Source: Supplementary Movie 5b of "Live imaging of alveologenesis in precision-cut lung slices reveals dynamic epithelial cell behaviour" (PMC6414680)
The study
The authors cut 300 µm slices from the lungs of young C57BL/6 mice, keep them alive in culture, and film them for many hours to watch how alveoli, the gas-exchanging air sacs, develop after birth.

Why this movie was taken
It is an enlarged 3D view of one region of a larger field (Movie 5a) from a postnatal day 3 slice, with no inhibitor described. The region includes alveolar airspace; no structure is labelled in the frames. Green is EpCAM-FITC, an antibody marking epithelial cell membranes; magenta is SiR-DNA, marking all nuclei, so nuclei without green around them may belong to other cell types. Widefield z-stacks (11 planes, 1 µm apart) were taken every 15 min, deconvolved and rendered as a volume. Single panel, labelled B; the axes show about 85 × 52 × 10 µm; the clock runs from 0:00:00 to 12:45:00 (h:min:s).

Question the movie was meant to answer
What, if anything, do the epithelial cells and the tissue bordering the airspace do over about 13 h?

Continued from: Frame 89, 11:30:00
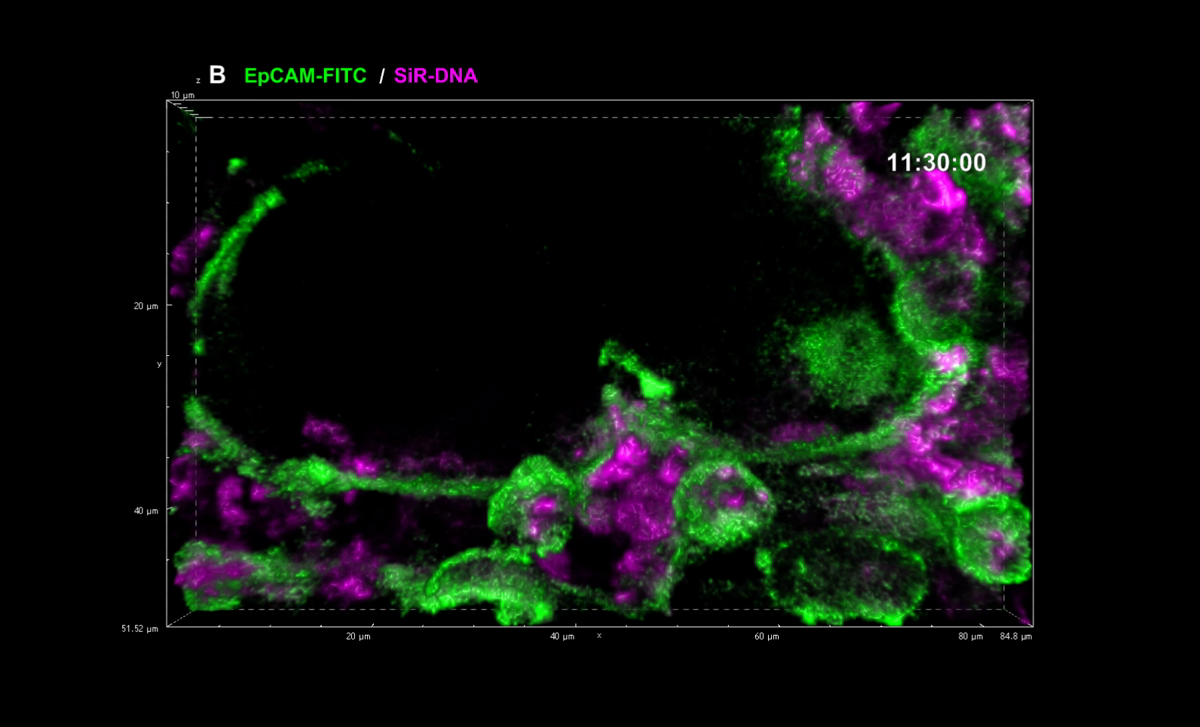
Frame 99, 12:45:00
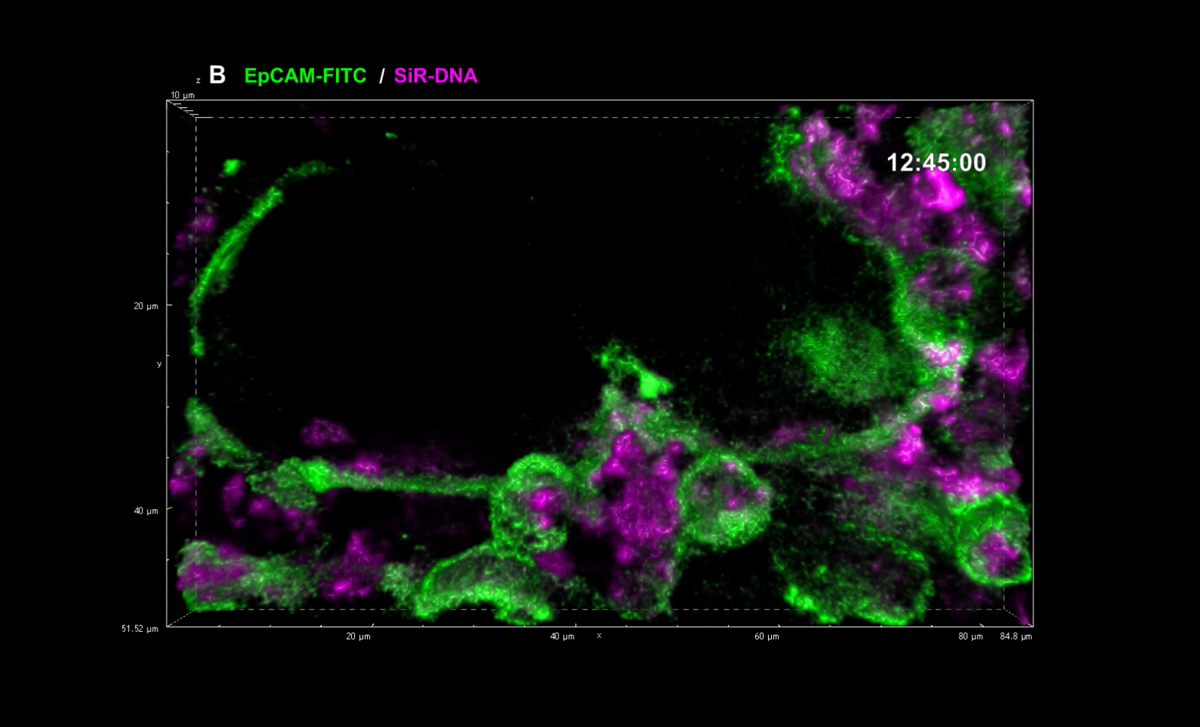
The non-epithelial part of the right-hand wall rearranges while its epithelium stays in place. From about 12:00 the nearly continuous band of EpCAM-negative nuclei behind the thin strand breaks up: one nucleus becomes compact and separate, and a dark gap opens between it and the nuclei bordering the lower-right plump cell. Interstitial or capillary cells may be shifting or rounding up, but that plump cell's nucleus enlarges and brightens as the large oval epithelial cell nearby loses part of its outline, so a depth shift probably contributes.

The crest's slanted protrusion stays joined to its wedge and changes little. The nuclear cluster below looks narrower and does not advance into the lumen. The plump cell to its left regains a fuller outline, supporting a change of optical level there.

Over almost 13 hours, this region shows an epithelium that keeps its neighbours while the crest in its lower wall becomes covered by EpCAM-positive membrane and its epithelial tip extends about 2-3 µm into the airspace. This could be an early step in raising a septum, carried at its tip by epithelium. The non-epithelial core is less stable and does not lengthen with it, so the movie shows a short epithelial extension and not a completed septum. Clear epithelial migration or division is not visible.

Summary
In postnatal day 3 lung, epithelium lines airspaces whose walls still contain many interstitial, capillary and immune cells. Here, plump EpCAM-ringed cells, probably type II, and thin epithelial strands keep their neighbours for 12:45 around an open airspace. The main event is at a crest in the lower wall, which the study's wider-field movie marks as the boundary between two airspaces. At 0:00 its nuclear core is largely bare of EpCAM beside a small cap. By 6:15 EpCAM-positive membrane covers nearly all of the core. The EpCAM-positive tip moves about 1 µm into the lumen by 2:45, 2 µm by 6:15 and 3 µm by 9:45, then holds to 12:45, ending 2-3 µm ahead; the strand beside it moves far less and the nuclear core does not follow. The tip meanwhile tilts, rounds into a ball by 8:00, forms a wedge with a hollow loop by 9:45 and collapses into a strand. Non-epithelial cells are less stable: a nucleus beneath the left strand disappears between 5:00 and 6:15, and nuclei arrive abruptly at the crest base (8:45), beside the thick septum (9:15) and near the lower-right plump cell (10:15). SiR-DNA falls by about half across the field and dips briefly at 4:30, 5:15 and 6:15, so fading nuclei alone do not show cell loss.

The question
The movie answers partly. Most epithelial cells hold position and contacts, as the plump cells and strands at 0:00, 6:15 and 12:45 show; I see no clear migration or division. At the crest, epithelium comes to cover a multinuclear, largely EpCAM-negative core and sends a short, changeable projection into the airspace. This fits the start of septation. It does not show a septum dividing the space: the gain is a few micrometres and the core stays behind. With only 10 µm of depth, real spreading over the crest cannot be fully separated from a tilted surface coming into view. That caution matters because longer, deeper imaging of day 5 and older lung slices found no ingrowing septa, and mesenchymal cells that looked like septal tips in single planes belonged to rings [PMC11949025].

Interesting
First, the crest tip extends while alternating between ball, loop and strand. It could be a bleb or an exploratory protrusion from an epithelial cell covering the crest. I am fairly confident it changes shape and extends, but unsure of its origin. Sparse membrane labelling with an actin reporter, plus myosin or actin inhibition, in deeper stacks would test this.

Second, the wall loses a nucleus beneath the left strand within about an hour while the epithelium around it keeps its outline. At the crest base, an oval nucleus gives way to small dense granules by 2:45. The first suggests a cell moving out of the imaged depth or being lost; the second resembles a dying nucleus. Confidence is moderate to low; a caspase reporter and stromal and endothelial labels would decide.

Third, EpCAM-negative nuclei arrive abruptly at 9:15 and 10:15, change shape within 15-30 minutes and mostly fade. They could be leukocytes crossing the wall or cells moving within a capillary. Confidence is moderate to low; CD45 and endothelial labels, imaged every minute, would distinguish these.

